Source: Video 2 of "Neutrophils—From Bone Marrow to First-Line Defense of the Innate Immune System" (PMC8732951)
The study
A review of how neutrophils (PMNs) leave the blood, migrate through tissue and act against pathogens, illustrated with the authors' own in vitro chemotaxis films.

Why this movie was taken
To illustrate the assay for reactive oxygen species (ROS). Human PMNs are embedded in a type I collagen matrix and exposed to a gradient of the chemoattractant fMLP; the text does not say which way the gradient runs. Grey appears to be transmitted light (phase contrast is named for another video). Red is dihydrorhodamine 123 (DHR), reporting ROS. Blue is not explained for this video; in the companion films it is DAPI, a DNA stain used to assess NETosis (release of nuclear DNA). Single field; the inset at upper right appears to locate it (yellow box) in a larger area. Scale bar 50 µm. The printed clock runs from 0:00:00 to about 4:29:06 (h:min:s).

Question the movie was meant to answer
Do PMNs in this assay produce ROS, and if so, where and when?

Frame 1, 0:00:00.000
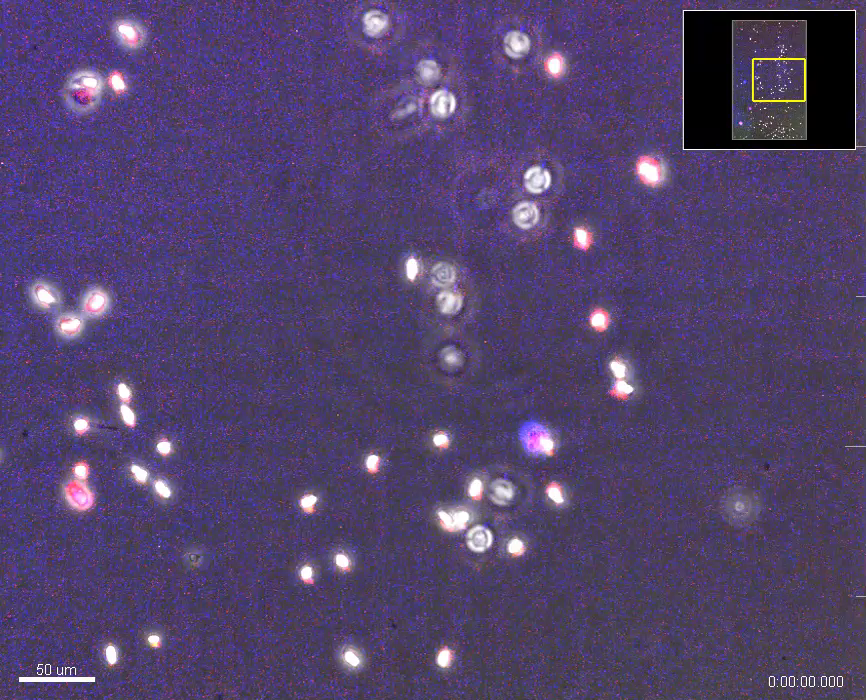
Human neutrophils sit scattered in a three-dimensional collagen gel, a simplified stand-in for tissue, where they are exposed to fMLP, a formylated peptide that resembles bacterial products. From other work, fMLP binds formyl peptide receptors, whose Gi and PI3K signalling drives polarised actin assembly and crawling, and can also activate the NADPH oxidase. The resulting superoxide yields hydrogen peroxide, and peroxidases help it oxidise DHR to fluorescent rhodamine 123. Because that product tends to stay in the cell, DHR reports accumulated oxidation more than the instantaneous burst. The film asks which neutrophils oxidise DHR, when, and whether they do so while migrating.

At clock zero most in-focus neutrophils are compact, round to slightly elongated and about 10 µm across; the larger ringed bodies are probably cells at other depths in the gel. DHR signal already edges many cells and fills a few more strongly, so some oxidation preceded filming, perhaps through handling or early priming, although thin one-sided fringes could be channel misalignment. One cell is different: a swollen, diffuse body about 20 µm wide carries the presumed DNA stain with DHR at its centre, beside a compact neighbour. It has probably lost membrane integrity; NETosis and other forms of death both remain possible. Movement and gradient direction cannot yet be judged.

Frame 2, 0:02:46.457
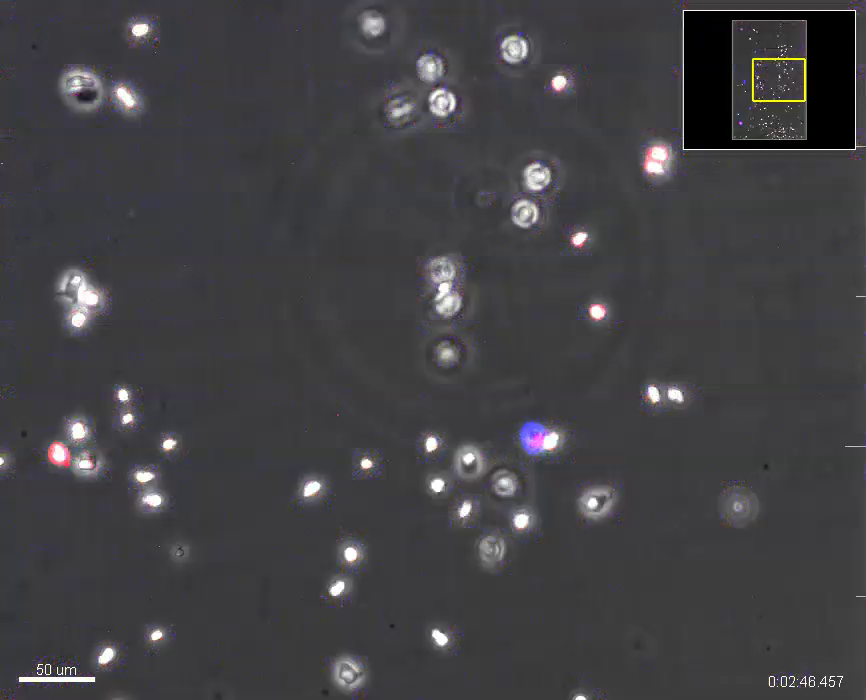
Many of the compact neutrophils are already crawling, as their receptors for fMLP would allow, though one interval cannot separate directed from random movement. The pair near the stained cell has shifted and separated, with apparent displacements of roughly 20-30 µm in under three minutes. Elsewhere a cell has wedged between two ringed bodies and the left-hand trio has drawn together, with no shared direction. A few cells now show a broad, pale margin around a bright body, probably spreading by actin-driven protrusion, although a change of depth could look similar. Most ringed cells barely move.

DHR remains clear in only a few cells, both displaced and nearly stationary ones, so ROS signal and motility are not obviously linked. Background signal fell everywhere, so the weaker cell edges need not mean less oxidation; the widespread edging at clock zero is therefore poor evidence of earlier ROS. The DNA-stained cell stays put, its stain not visibly spreading, which favours an already dead or permeable cell over active DNA release during this interval.

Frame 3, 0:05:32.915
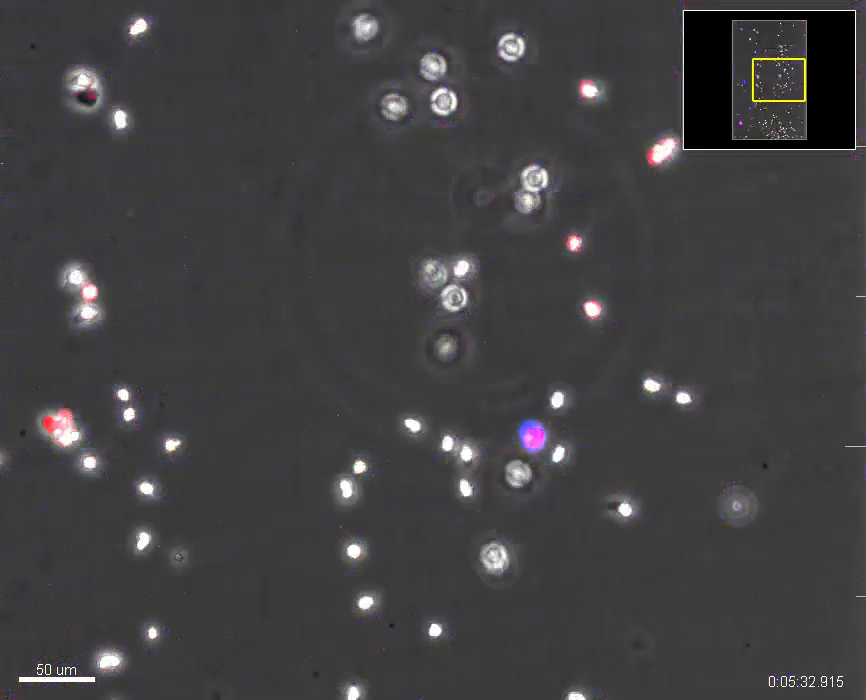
A few more neutrophils now register oxidation, while most crawl on without visible DHR. In the left-hand trio, a cell that lacked clear DHR now carries it. Lower on that side, the strongly positive cell has joined a neighbour in a patchy, DHR-rich cluster. Contact could boost ROS, or cells already positive may simply have met. One positive cell travelled about 20 µm while two others barely moved, which again separates ROS from motility. Apparent speeds near 7 µm/min suit actin-driven crawling, still without a shared direction.

The DNA-stained cell now has DHR across much of its interior, yet its stain has not spread, giving no sign of DNA release. Its peroxidases may be oxidising DHR after membrane failure; residual oxidase activity or an overlapping cell is also possible. Its mobile neighbour has separated from it. Two pale-margined cells now look compact, so those margins were transient, from retracted protrusions or changed depth.

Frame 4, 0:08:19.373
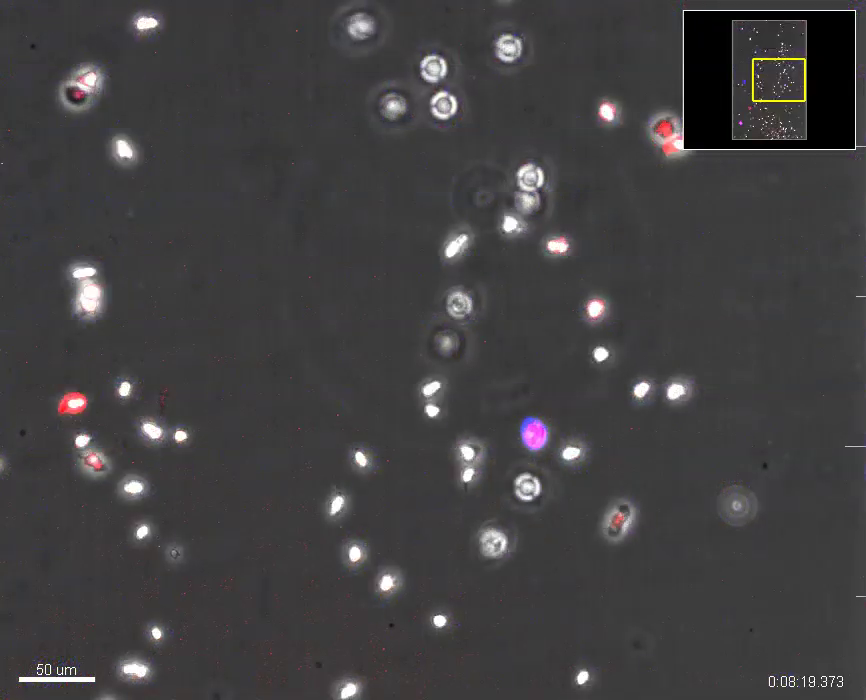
Neutrophils keep crawling and changing shape, and oxidation becomes visible in some of those that spread. Below and to the right of the DNA-stained cell, a compact neutrophil has become an elongated, dark-bodied cell with patchy DHR at its centre. It has probably flattened through actin-driven spreading, with adhesion-linked oxidase activity one possible source of the signal. Spreading may also simply unmask older product, because the glare of rounded cells can hide DHR; earlier notes therefore probably undercounted positive cells.

The DHR-rich cluster on the left has come apart into separate positive cells, so that contact was transient. In the trio above it, the distinct DHR signal is lost in an overlapping pair, more likely obscured than lost. One ringed cell in the central group is gone, and elongated, in-focus cells now lie nearby; it probably joined the crawling population, although identities are uncertain. The DNA-stained cell fills further with DHR, still without DNA spreading.

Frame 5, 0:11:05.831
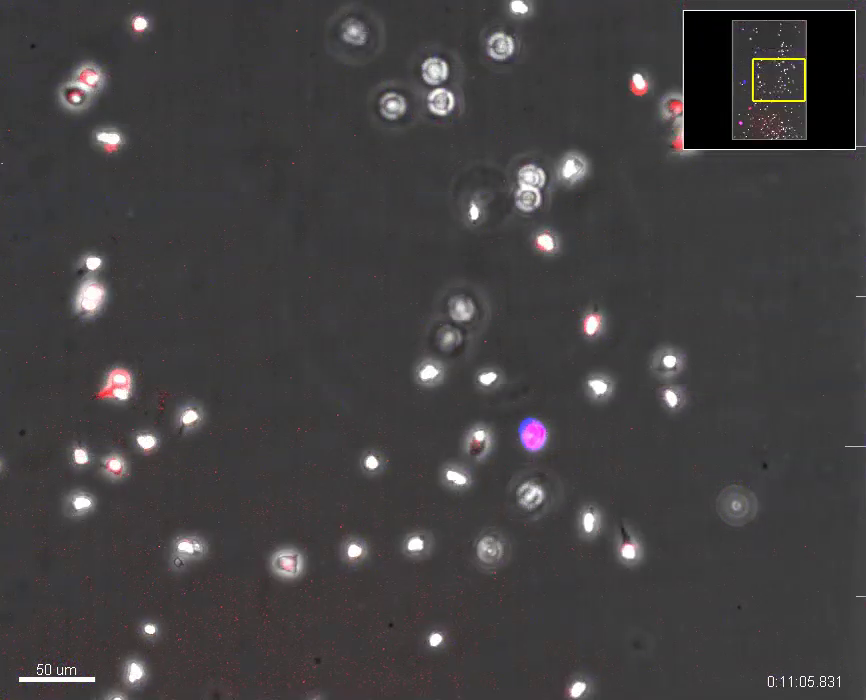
The neutrophils are polarising as they crawl, and some of the DHR-positive ones now show a clear rear. The flattened cell below the DNA-stained cell has drawn itself into a compact body, apparently about 20 µm further down, with a dark process trailing behind, probably a uropod pulled along by myosin contraction. Its DHR patch has shrunk to a fringe, which supports masking by the glare of compact cells rather than loss of product. Conversely, one of the pair beside the DNA-stained cell has spread and reveals DHR in its dark part.

On the left, the strongest DHR-positive cell has apparently moved about 30 µm to touch a neighbour, its DHR-filled tail pointing back along that path. So cells carrying much oxidised product can still migrate. These two cells head roughly at right angles to each other, so a shared chemotactic direction is still not evident. The DNA-stained cell stays put with its stain confined. DHR speckle has also appeared between the cells, densest toward the crowded region below the field. It may be oxidised product spreading from cells there, although out-of-focus glow or background could look similar.

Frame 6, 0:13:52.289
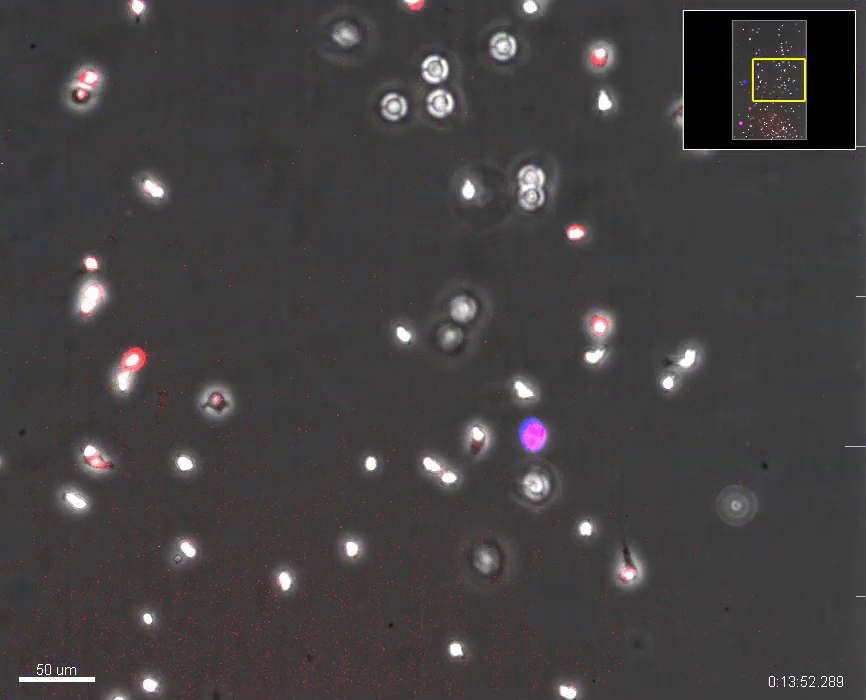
The neutrophils keep cycling between spreading and contraction as they crawl, and visible DHR tracks that cycle. On the left, a cell with a short dark tail but no distinct DHR has apparently moved about 20 µm and flattened, exposing DHR at its centre. Conversely, the flattened, DHR-positive cell low in the field has contracted to a compact body with only a trace. This pairing strengthens the masking explanation, though a new burst in the first cell remains possible.

The strongest DHR-positive cell has drawn in its tail and advanced ahead of its neighbour, probably by myosin-driven rear contraction. The cell trailing a dark process has moved another 15 µm or so, its rear stretched into a thin strand that probably still grips collagen. Another DHR-positive neutrophil shifts about 20 µm, while one nearby hardly moves and is joined by a DHR-poor neighbour.

Headings remain mixed. The DNA-stained cell is unchanged, again without sign of DNA release.

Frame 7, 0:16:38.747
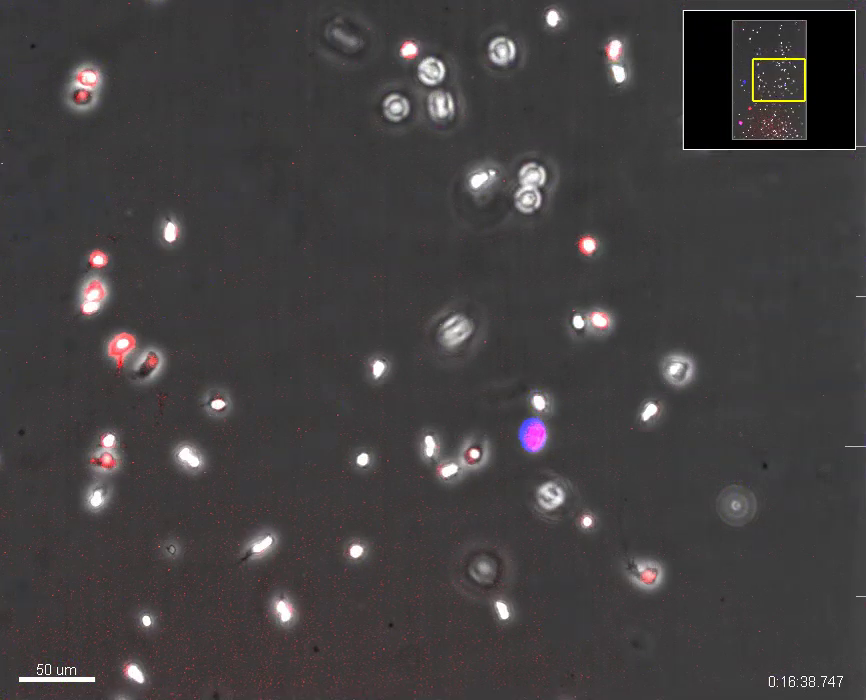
Oxidation is becoming more apparent in several neutrophils along the left side while they keep crawling. The touching pair above the strongest DHR-positive cell now shows clearer DHR, which suggests continued accumulation, although shape-dependent masking could contribute. That strongest cell has turned and advanced about 13 µm, trailing a DHR-filled tail. Its neighbour has probably separated and flattened, exposing DHR inside its dark body. The flattened cell nearby has contracted in place to a bright core with a DHR fringe, again fitting masking.

A DHR-poor neutrophil has run almost 50 µm, about 17 µm/min, away from a small ring-like object that it had been touching. Its dark tail points roughly backward, so strong polarity does not require visible ROS. The cell with the thin strand has drawn most of it in and turned sideways, showing more DHR.

The DHR speckle between cells thickens, most strongly toward the crowded region below the field, as diffusing oxidised product or distant glow would.

On the right, a compact cell apparently becomes ringed, which supports changes in depth. Headings remain mixed, and the DNA-stained cell, now touched by a neutrophil, hardly changes.

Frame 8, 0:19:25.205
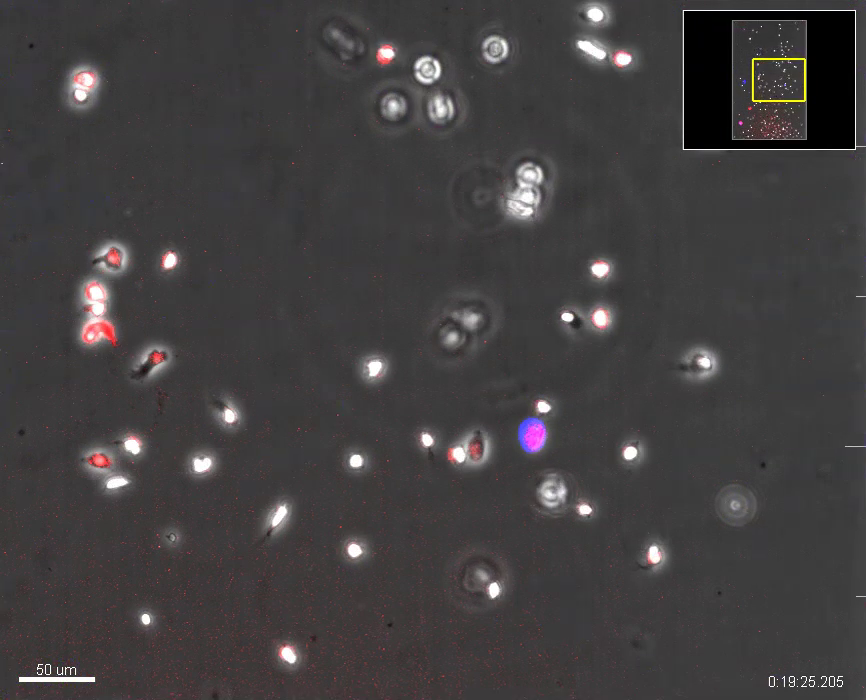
Neutrophils now show clearer front-to-rear polarity as they crawl, whether or not they carry visible DHR. Several on the left advance with dark tails behind them. One DHR-poor cell moves about 22 µm and one DHR-positive cell about 10 µm. In the positive cell and the elongated cell below it, DHR fills the body but largely spares the tail, probably because product sits in central organelles. Rhodamine 123 is known to collect in mitochondria, so its position need not mark where ROS formed.

The strongest DHR-positive cell has turned again, curling against the touching pair with its DHR-filled tail behind. A previously DHR-poor neutrophil has moved about 19 µm and gained a distinct fringe, possibly new oxidation. In the uppermost pair, one cell rounds up and loses visible DHR, again fitting masking.

On the right, a ringed cell sharpens into a tailed crawler, so at least some ringed bodies are motile cells. Several cells drift rightward, but others do not, and the DNA-stained cell is unchanged.

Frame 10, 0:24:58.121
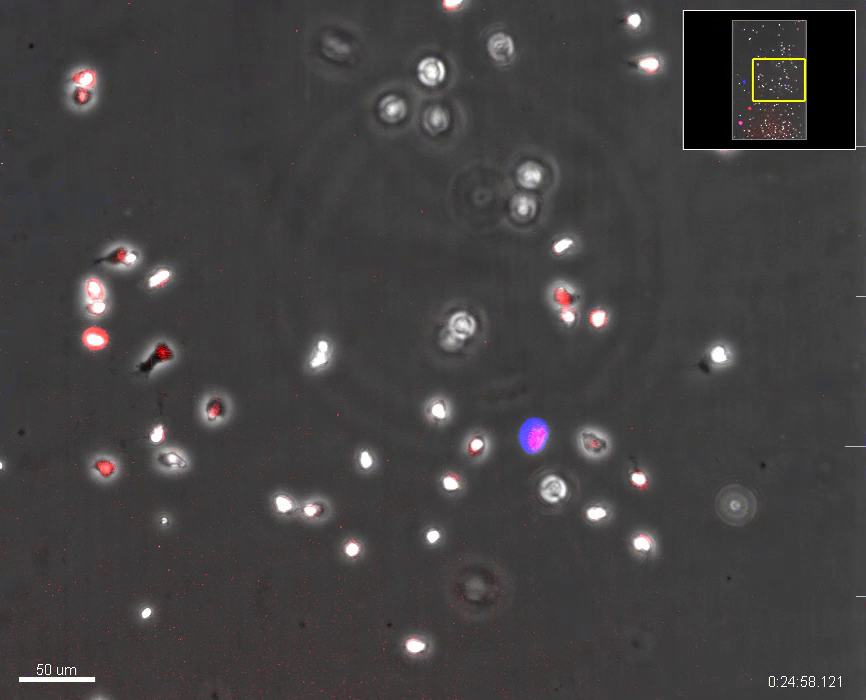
The neutrophils keep crawling, and this interval separates real differences in oxidation from masking by shape. Several cells that spread reveal DHR inside, including the lower cell of the uppermost left pair and the neutrophil that crept around the DNA-stained cell, then left it without engulfing it or visibly disturbing its stain. Yet a neighbour in the left group flattens equally and shows no distinct DHR, so some cells probably have accumulated little oxidised product. Conversely, a compact, DHR-poor cell on the right gains a clear patch while still compact, which supports new oxidation.

Fast movement occurs with or without much DHR. A strongly positive cell travels about 55 µm to the upper edge, while one with only a faint fringe apparently covers about 80 µm rightward (15 µm/min). The strongest DHR-positive cell instead pulls in its tail and rounds up nearly in place. Several lower cells move rightward, but others go left or upward, so directed chemotaxis remains unproven.

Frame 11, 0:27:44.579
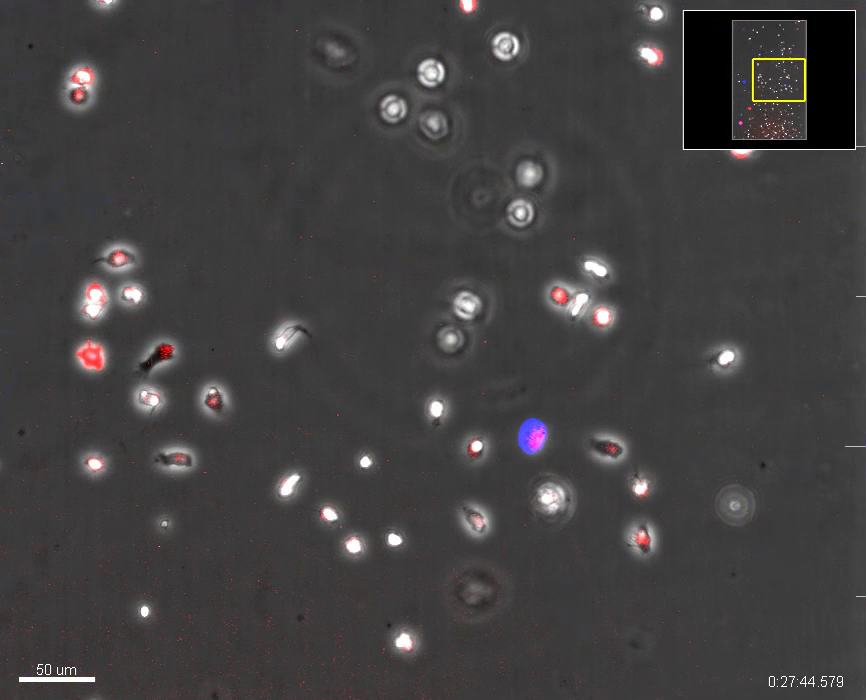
Flattening now exposes stored oxidation in more of the crawling neutrophils. The strongest DHR-positive cell, round a moment ago, has spread into a lobed shape about 11 µm further down, with DHR filling nearly its whole outline. So a heavily oxidised cell can still remodel its actin cortex and protrude. The flattened neighbour that seemed to lack DHR has become an elongated, tailed cell with weak central signal. The previous note was therefore too quick to call it product-poor, although new oxidation is possible. Nearby, a DHR-filled cell contracts to a bright core with only a fringe, again fitting masking.

A better candidate for low accumulation is the neutrophil that apparently moved about 24 µm leftward, stretching out with a trailing tail yet showing no distinct DHR. A strongly polarised positive cell meanwhile barely advances. Lower down, two touching cells separate in different directions, so headings remain mixed.

The DNA-stained cell is losing DHR, now about 60% of its level at 0:14, while its DNA stain stays strong and confined. In a permeable, dead cell this probably means that product leaks or bleaches faster than it forms.

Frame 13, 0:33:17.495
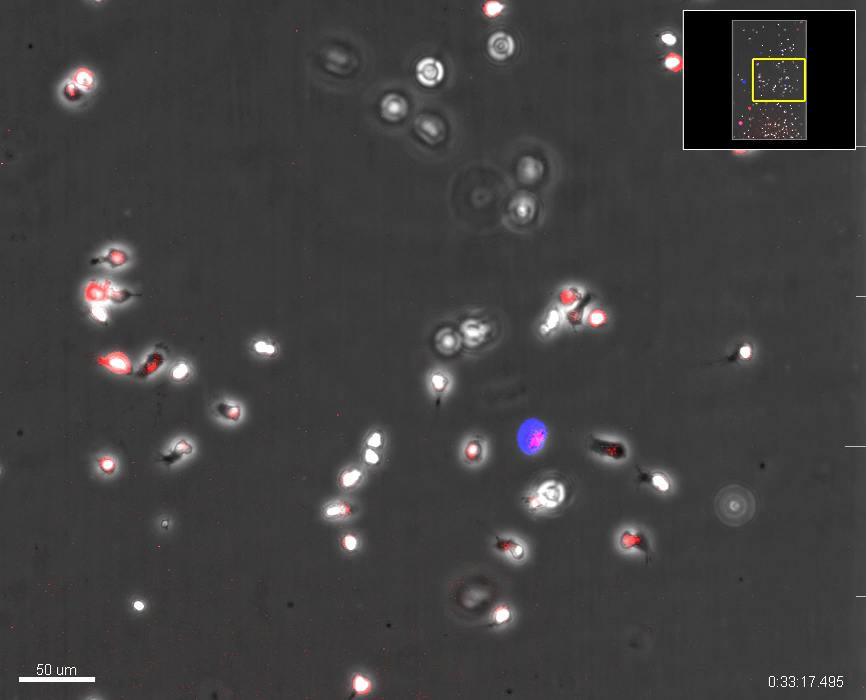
The neutrophils keep crawling by stretching and contracting, and one heavily oxidised cell completes the cycle. The strongest DHR-positive neutrophil first rounds up in place, its product reduced to a rim, then repolarises and advances about 15 µm rightward with a DHR-filled tail, probably as myosin gathers up the rear. A cell lower in the centre likewise contracts, then flattens about 30 µm away and shows DHR in its dark rear, again fitting masking.

Nearby, five mostly compact neutrophils converge into a loose file. A shared path or neutrophil-derived attractants such as LTB4 could explain this, as could chance. Low in the field, a DHR-fringed cell covers over 60 µm rightward and slightly upward, while another DHR-positive cell enters at the lower edge.

The ringed body below the DNA-stained cell proves to be overlapping cells, as a DHR-containing neutrophil partly emerges from it. Several cells head rightward, but others do not; the DNA stain stays confined.

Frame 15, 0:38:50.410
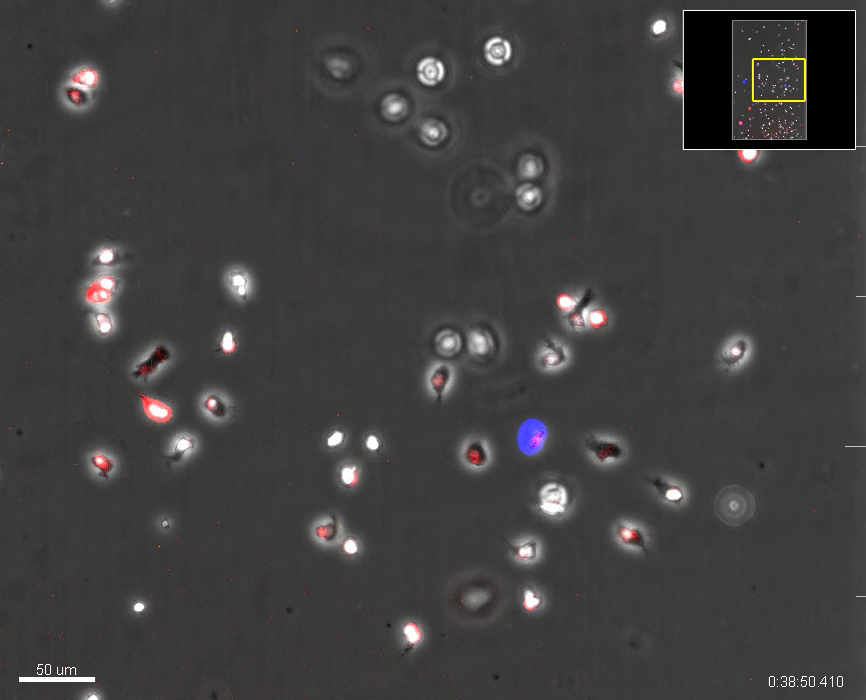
The neutrophils keep repolarising, so the heavily oxidised state has not locked any one shape in place. The strongest DHR-positive cell balls up with a ruffled edge beside its flattened neighbour, then re-forms a DHR-filled tail and heads down and to the right, about 40 µm in all. That neighbour stays put and stretches, its DHR thinning from a central patch to scattered grains, probably product held in organelles. At the top of the left column, a DHR-positive neutrophil swaps its tail from one side to the other, apparently reversing front and rear.

The loose file is breaking up rather than tightening: one cell leaves sideways and another flattens, exposing DHR. This weakens the idea of sustained attraction such as LTB4 relay and favours a brief encounter. A DHR-fringed neutrophil low in the field runs almost 50 µm up and to the right. Headings still conflict, and the DNA stain remains confined.

